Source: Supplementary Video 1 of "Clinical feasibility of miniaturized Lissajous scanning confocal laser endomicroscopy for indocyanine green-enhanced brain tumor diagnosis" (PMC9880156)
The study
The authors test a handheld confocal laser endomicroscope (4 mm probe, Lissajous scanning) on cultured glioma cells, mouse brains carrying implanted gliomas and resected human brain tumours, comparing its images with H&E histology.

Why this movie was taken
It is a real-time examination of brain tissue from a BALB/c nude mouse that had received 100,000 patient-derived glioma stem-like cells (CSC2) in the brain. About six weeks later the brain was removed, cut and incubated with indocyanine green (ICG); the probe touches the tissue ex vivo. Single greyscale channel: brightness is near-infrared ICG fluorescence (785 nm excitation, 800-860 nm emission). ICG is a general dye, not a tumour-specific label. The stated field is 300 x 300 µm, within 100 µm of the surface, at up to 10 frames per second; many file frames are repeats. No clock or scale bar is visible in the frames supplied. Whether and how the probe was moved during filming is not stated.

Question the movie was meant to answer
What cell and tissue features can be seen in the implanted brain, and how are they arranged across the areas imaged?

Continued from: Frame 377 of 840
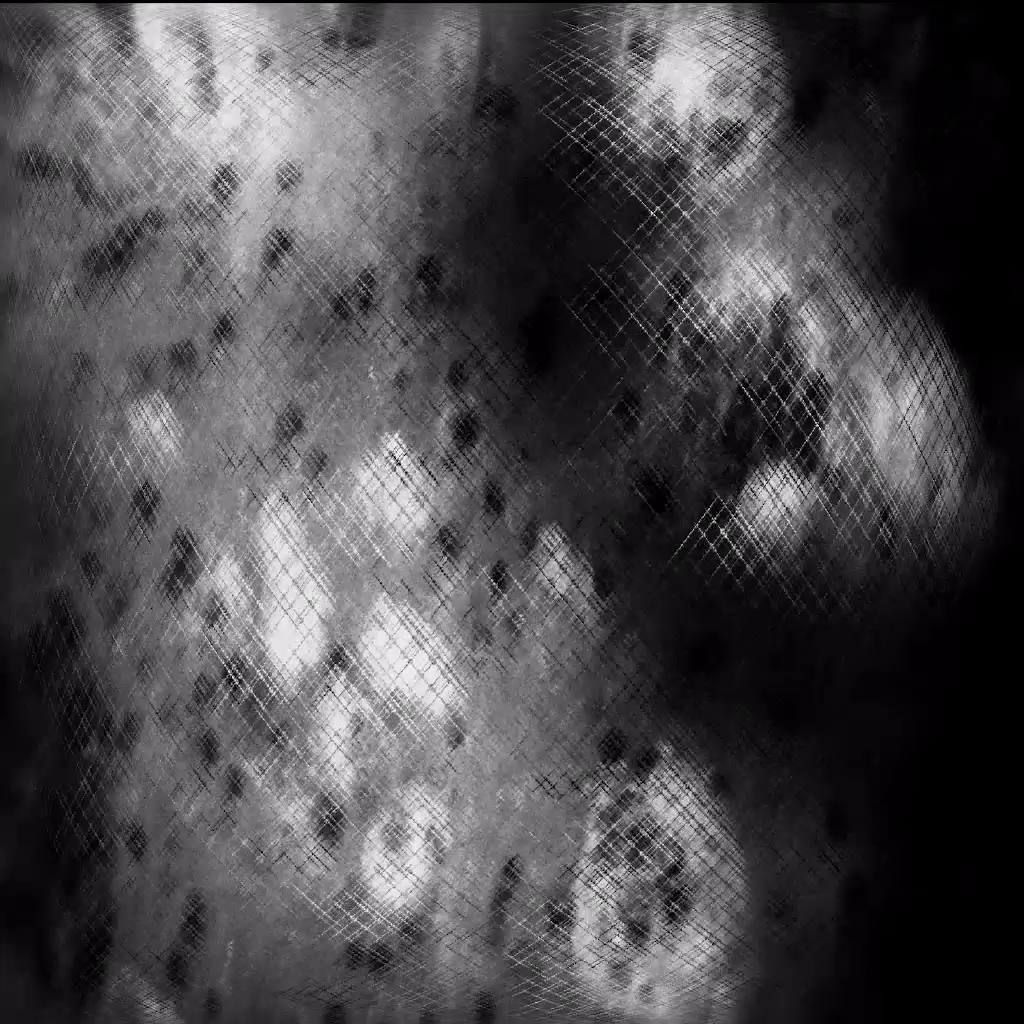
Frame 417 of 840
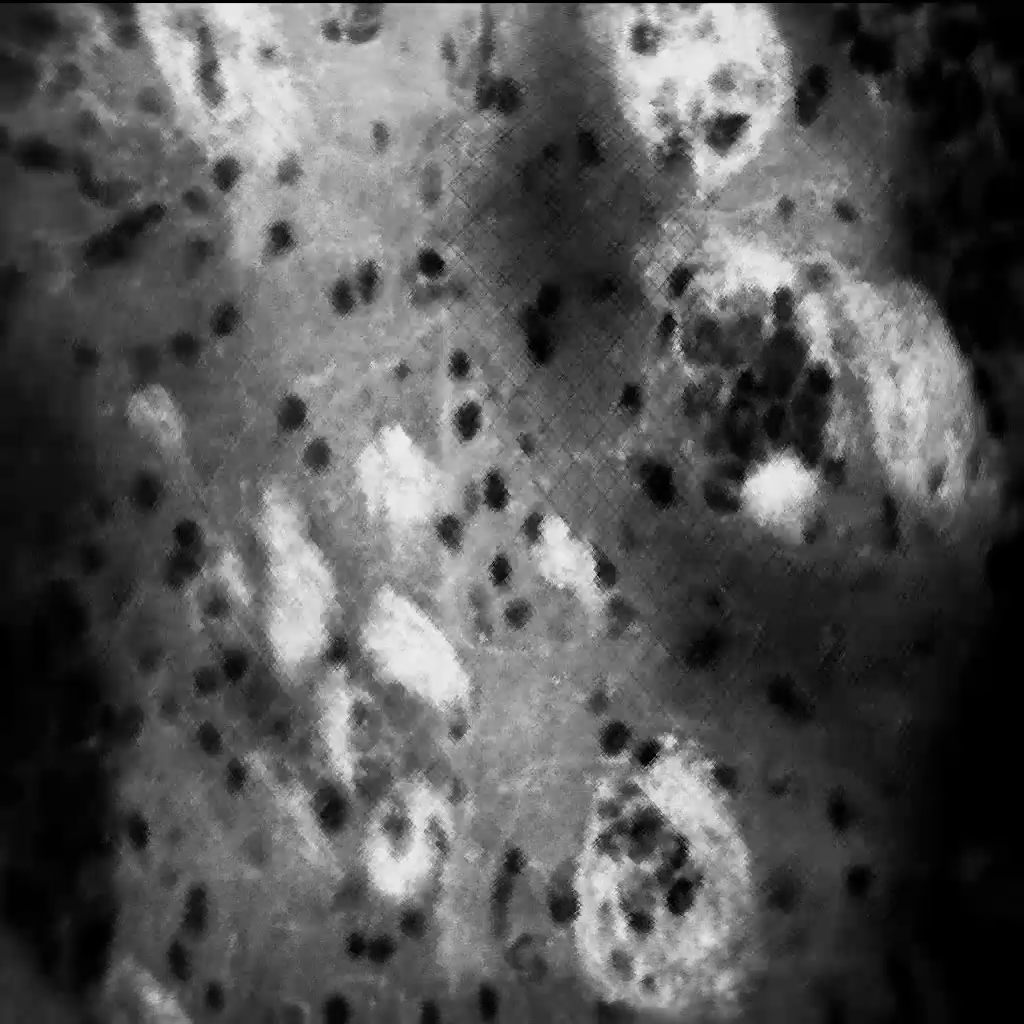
The tissue comes to rest almost at once and then stays put, so its cells sharpen without migrating or changing shape. Later in the interval, neuropil near the bundles brightens toward the former dark band while the opposite flank dims, again fitting a small change in contact or focus. Grey matrix and separate cell bodies now show inside that band, so it is parenchyma rather than a cavity.

The clearer section strengthens the contrast in cell packing. Beside the streaked bundle, polygonal cells press together with only thin rims between them, whereas neuropil cells lie apart or in pairs, probably neurons with satellite glia. In the large lower oval, about a dozen cells crowd one side within bright, probably myelinated matrix, which would fit glioma infiltrating a fascicle. The upper oval's larger angular dark profile, about 14 µm wide, has a mottled grey interior, so it is more likely a large cell or merged cells than an open capillary. Crowded cells reappear beyond the upper oval, supporting displacement of the original nest area.

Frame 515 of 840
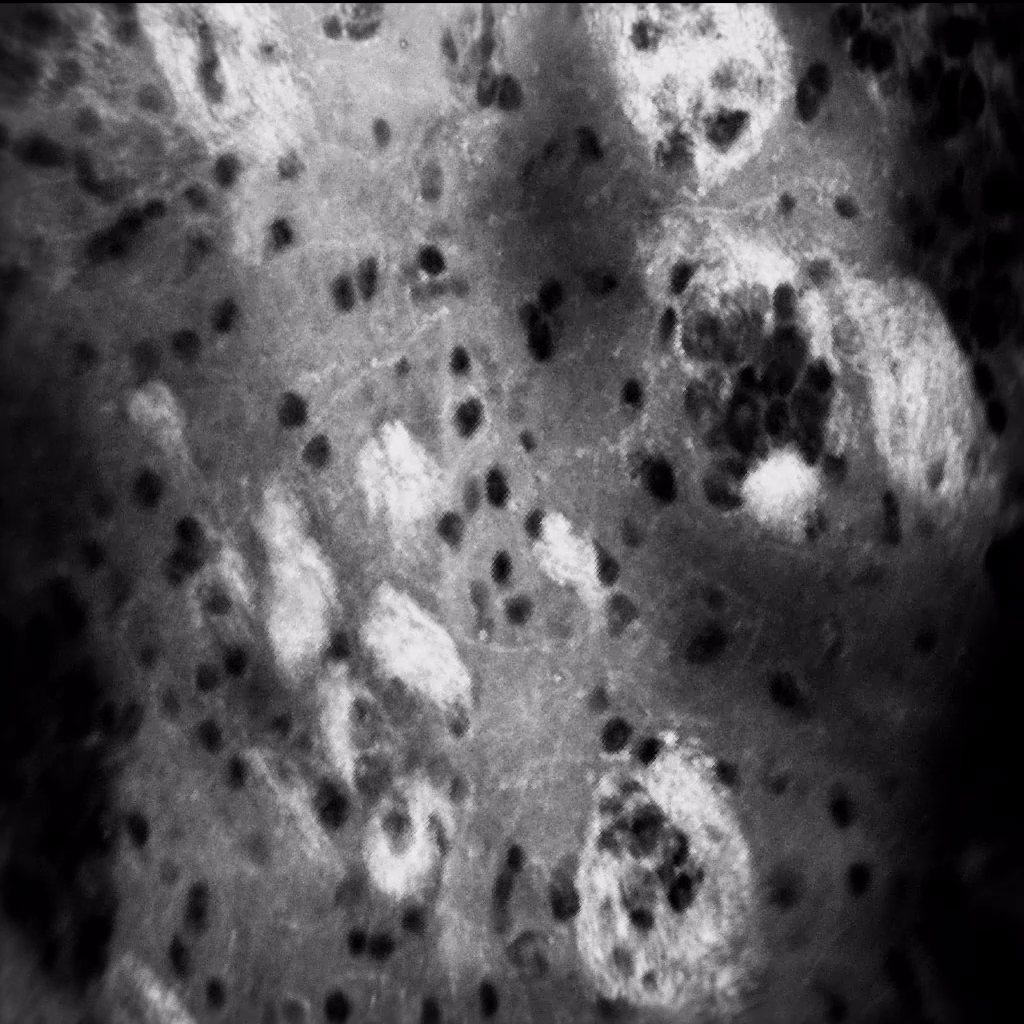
The tissue stays mechanically still, and with the scan lattice gone early on, the cells hold their shape, position and ICG contrast. No migration, swelling or marked bleaching is visible, as expected of excised tissue over a short recording.

The compact cluster beside the streaked bundle now shows two appearances: nearly black polygonal cells joined by thin rims, and a mottled grey group on the flank away from the bundle. These could be different cell types or states, or one population cut at different depths. Crowded, thin-rimmed cells also resolve beyond the bundles at the margin, consistent with the original nest, so the two ICG-bright bundles probably lie between tumour-like cell groups. On the opposite side, another streaked bundle is flanked by crowded grey and dark cells, some in short rows, so crowding is not confined to the nest side.

Fine, beaded strands cross the neuropil, one starting near the gap between the upper oval and the cluster; they are probably varicose axons, although thin vessel walls are possible. Cells look sharp inside the darker band, yet the same neuropil stained as brightly as its surroundings in the first view. Its dimness is therefore probably weaker light collection or contact there, not poor dye access.

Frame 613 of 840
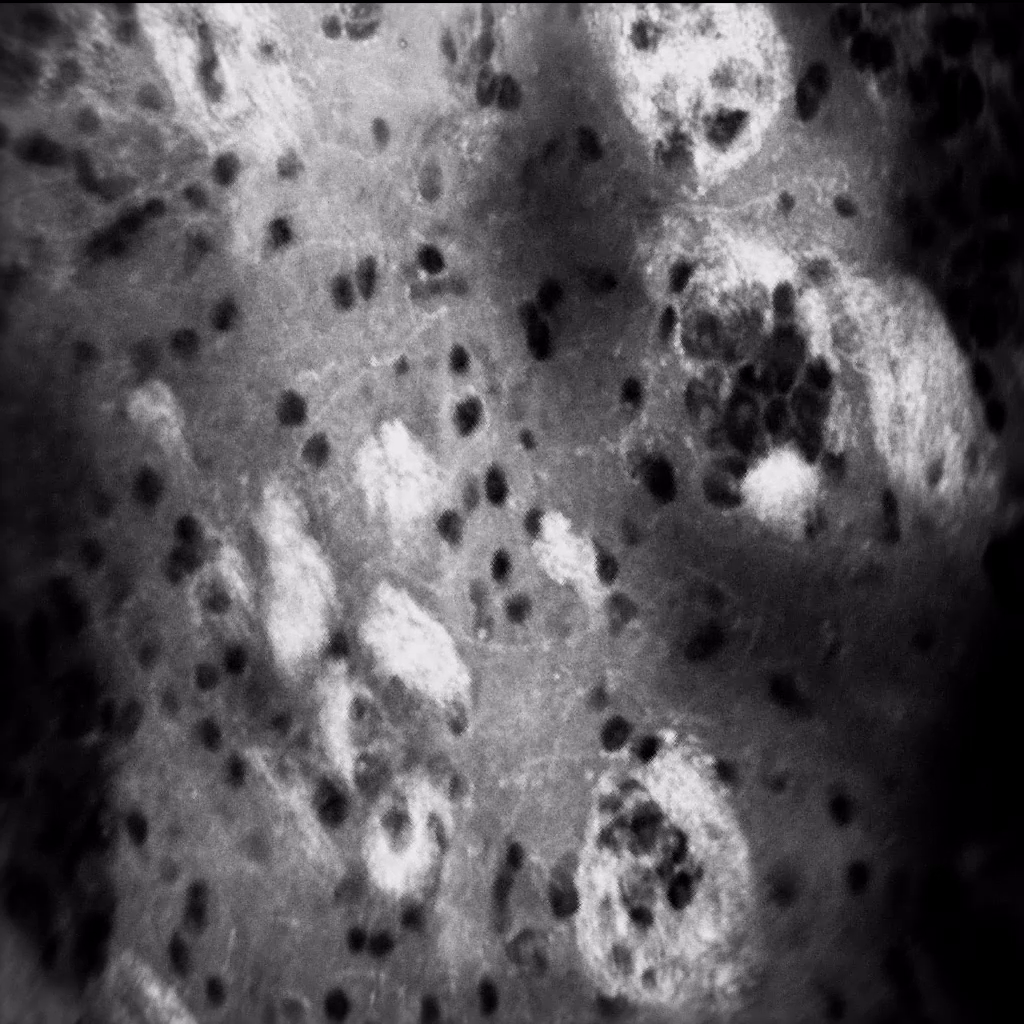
The brain tissue shows no clear biological change: neuropil cells, axon bundles and both crowded cell groups keep their shape and neighbours, with at most about a micrometre of drift. ICG signal drifts slowly and in opposite directions: neuropil on the small-fascicle side gains about 8% while the darker band beside the cluster loses about 12%. A slight tilt or easing of contact would do this; general bleaching or washout would only dim the tissue. This stillness cannot tell us whether the tumour-like cells are alive or were migrating before excision.

The fine beaded strand crossing the neuropil persists with the same course, so it is a real structure rather than scan noise, probably a varicose axon or a thin vessel wall. One nearby dark body keeps a pale rim, which would fit a weakly stained nucleus within brighter cytoplasm, or a soma edged by bright neuropil. In the compact cluster, the thin rims and the grey-versus-dark difference also endure. That makes momentary noise an unlikely cause, but still does not separate cell type from cutting depth.

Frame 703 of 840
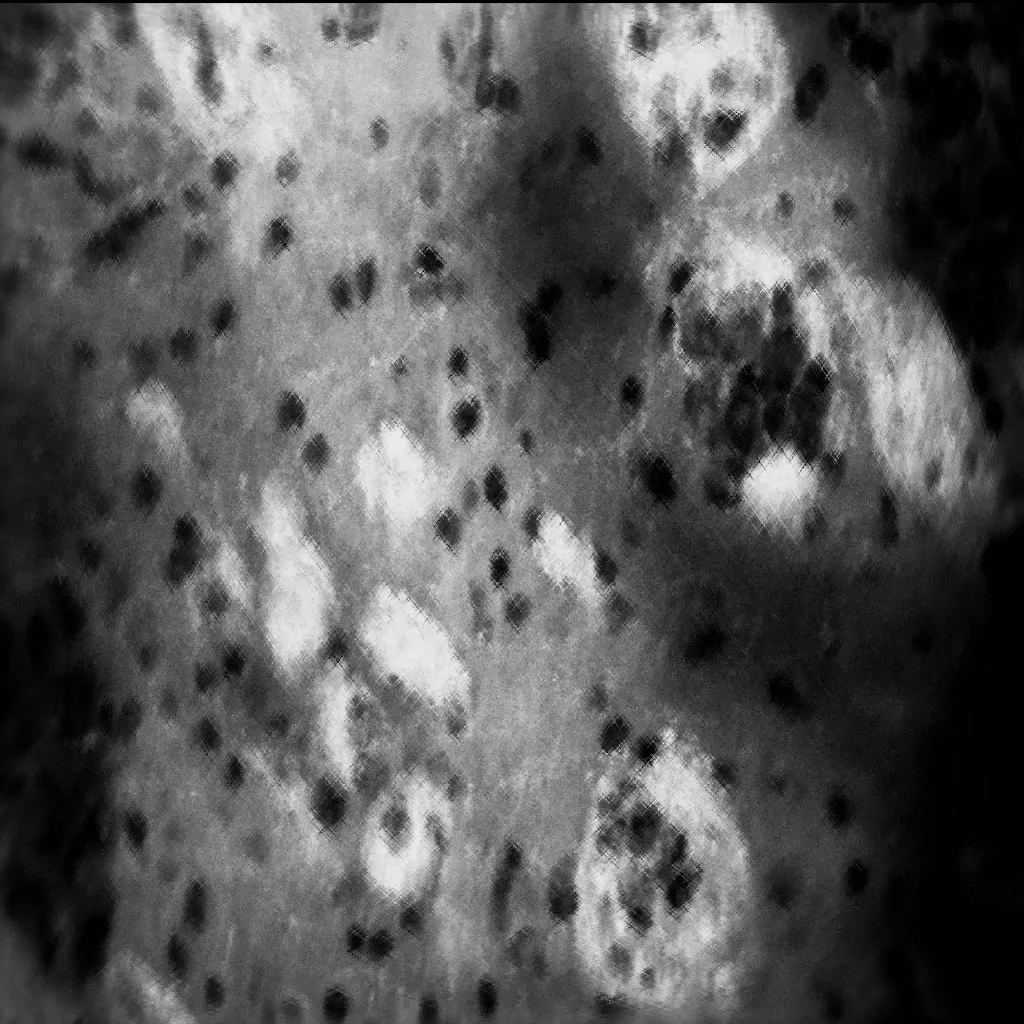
The tissue holds still for nearly the whole interval, with cells and axon bundles unchanged and only the same slow, opposite drift in ICG signal, then begins a slight mechanical shift. At the end, cell and bundle edges become stepped by about 1-2 µm as scan lines from slightly different positions mix. The cluster's thin rims and the beaded strand fade together, so this is not axon breakdown or cells losing contact.

The long still phase shows how the compact cluster sits among axons. ICG-bright matrix caps it at both ends and the streaked bundle runs along one flank, while a thin, bright, beaded edge borders its grey cells. The cluster may therefore occupy the middle of a fascicle, parting the axons as it expands, much like the cell group inside the lower oval. Glioma growing within white matter would fit, but cells packed around a small vessel could produce the same pattern, and one optical section cannot show whether the bright pieces join at another depth.

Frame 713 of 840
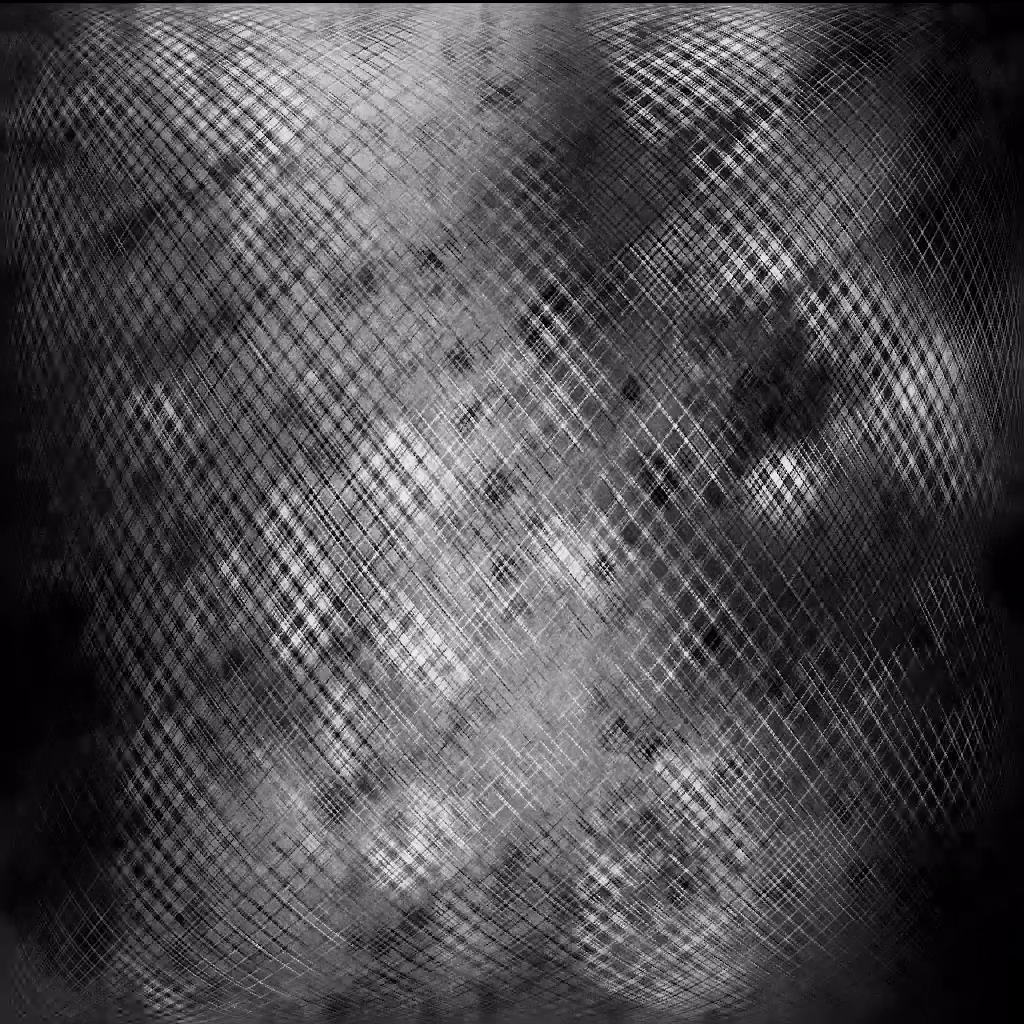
The slight shift at the end of the last interval grows into a clear movement of tissue against the probe, with no sign of a cellular response. Dark scan lines now cut through the ICG-bright axon bundles, while bright ones cross the dim parenchyma between the compact cluster and the lower oval. Pure loss of contact or bleaching would only darken the tissue, so different tissue, or a different depth, is probably being sampled at these places.

The cluster's thin rims and the grey-versus-dark cell difference disappear first, whereas the whole cluster, its bright cap and the larger fascicles stay recognisable in their old places. Those remnants are probably lines not yet overwritten, so the bundles are not fragmenting and the cells are not fusing. Excised brain cannot move itself this quickly; the probe or specimen was probably moved, but direction and distance cannot be read, and no new cell arrangement has resolved.

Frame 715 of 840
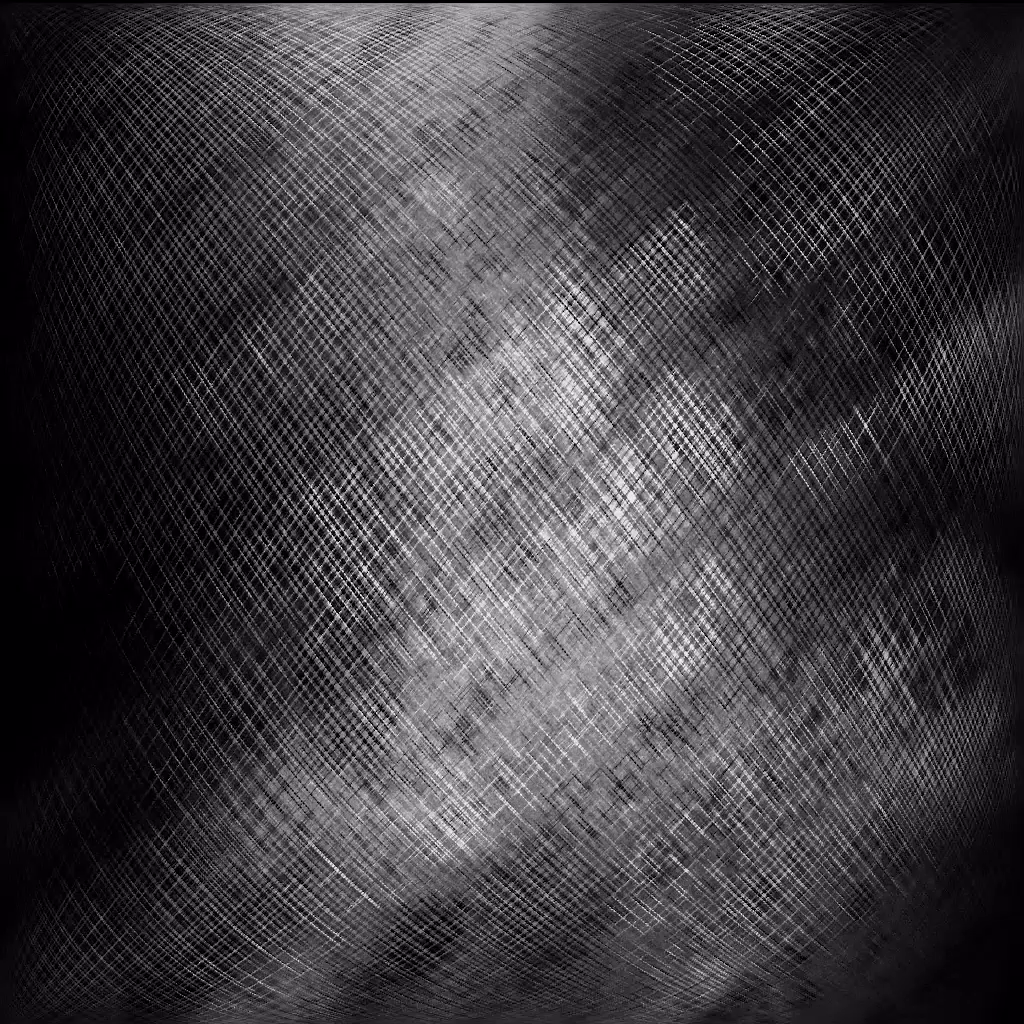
The brain tissue continues to slide against the probe, and most of the earlier cellular layout has now been replaced. The bright cap and streaked axon bundle around the compact cluster survive only as sparse scan lines, which supports reading those remnants as old lines awaiting overwriting. The cluster's dark core has given way to dim, mottled tissue without resolvable cells, so nothing shows its cells dispersing or dying.

Several ICG-bright patches now occupy what was mainly grey neuropil between the ovals and the cluster. They are the group of small, probably myelinated fascicles carried over with their spacing intact; new dye binding would not redraw the pattern this quickly. The group has moved about 105 µm toward the cluster's side, a displacement that would carry the cluster itself to the edge of view or beyond. Mixed scan lines still blur single cells. Diffuse dimming on the opposite side could reflect weaker contact or newly arrived tissue. No tumour-like nest can be identified until the tissue settles.

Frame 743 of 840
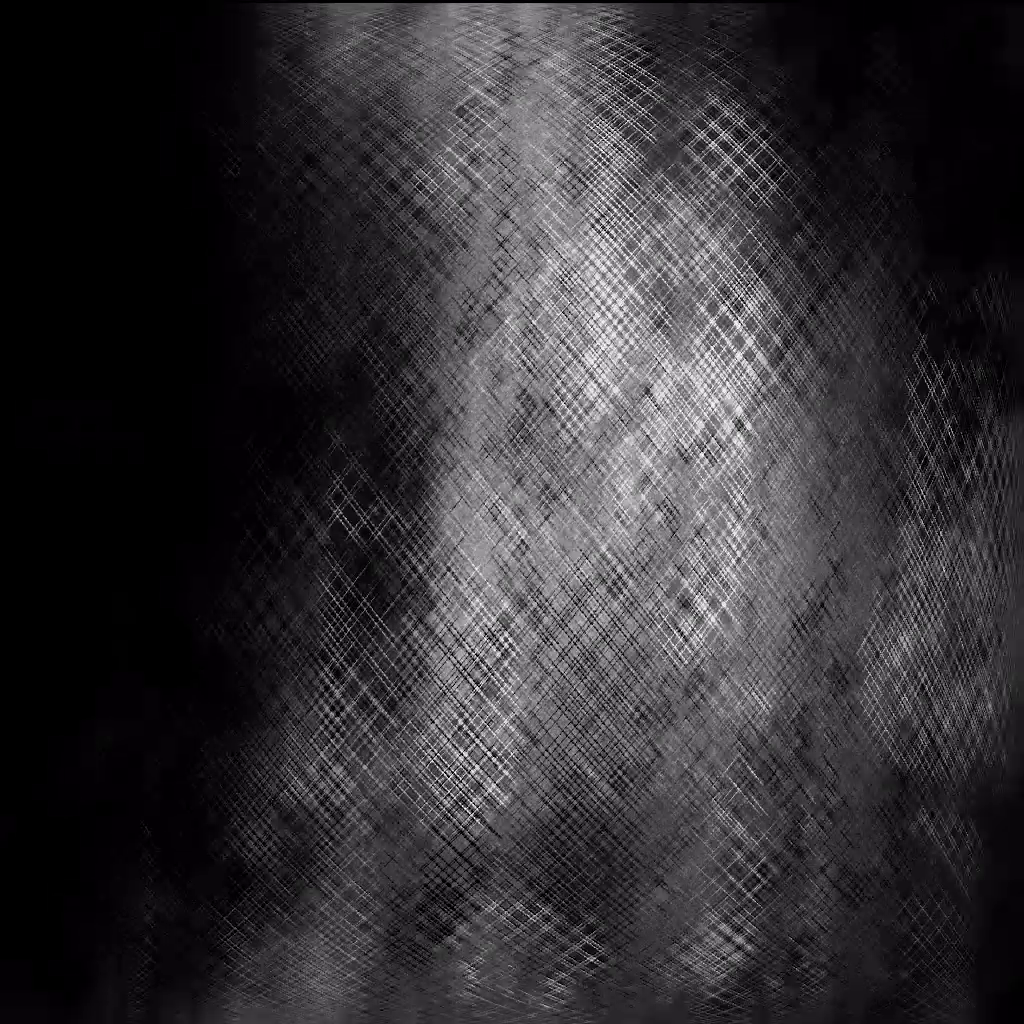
The brain tissue briefly comes to rest, showing mostly preserved striatum-like grey matter, before sliding again. The ICG-bright patches sharpen into the same group of compact fascicles seen beside the cluster, up to about 50 µm long. One is finely granular, as expected of an axon bundle cut across, and another holds only one or two dark cells, perhaps oligodendrocytes.

Between them, cell bodies lie singly, in pairs or in short rows, probably neurons and glia. The rounded bundle packing about a dozen dark cells is the earlier lower oval, carried to the edge of view; focal glioma infiltration would fit, but glia or perivascular cells remain possible. The compact cluster is out of view.

A sharp-edged, nearly black profile about 20 µm wide could be an emptied vessel, and a diffuse dark area lies beside it. A straight brightness step crosses the neuropil nearby, where the previously scanned area ended. The scanned side is about 1.5 times brighter, so the step is probably a mark left by earlier illumination, not a tissue boundary and not bleaching.

Cells hold still during the pause; scan lines then replace the whole pattern, again indicating probe or specimen movement.

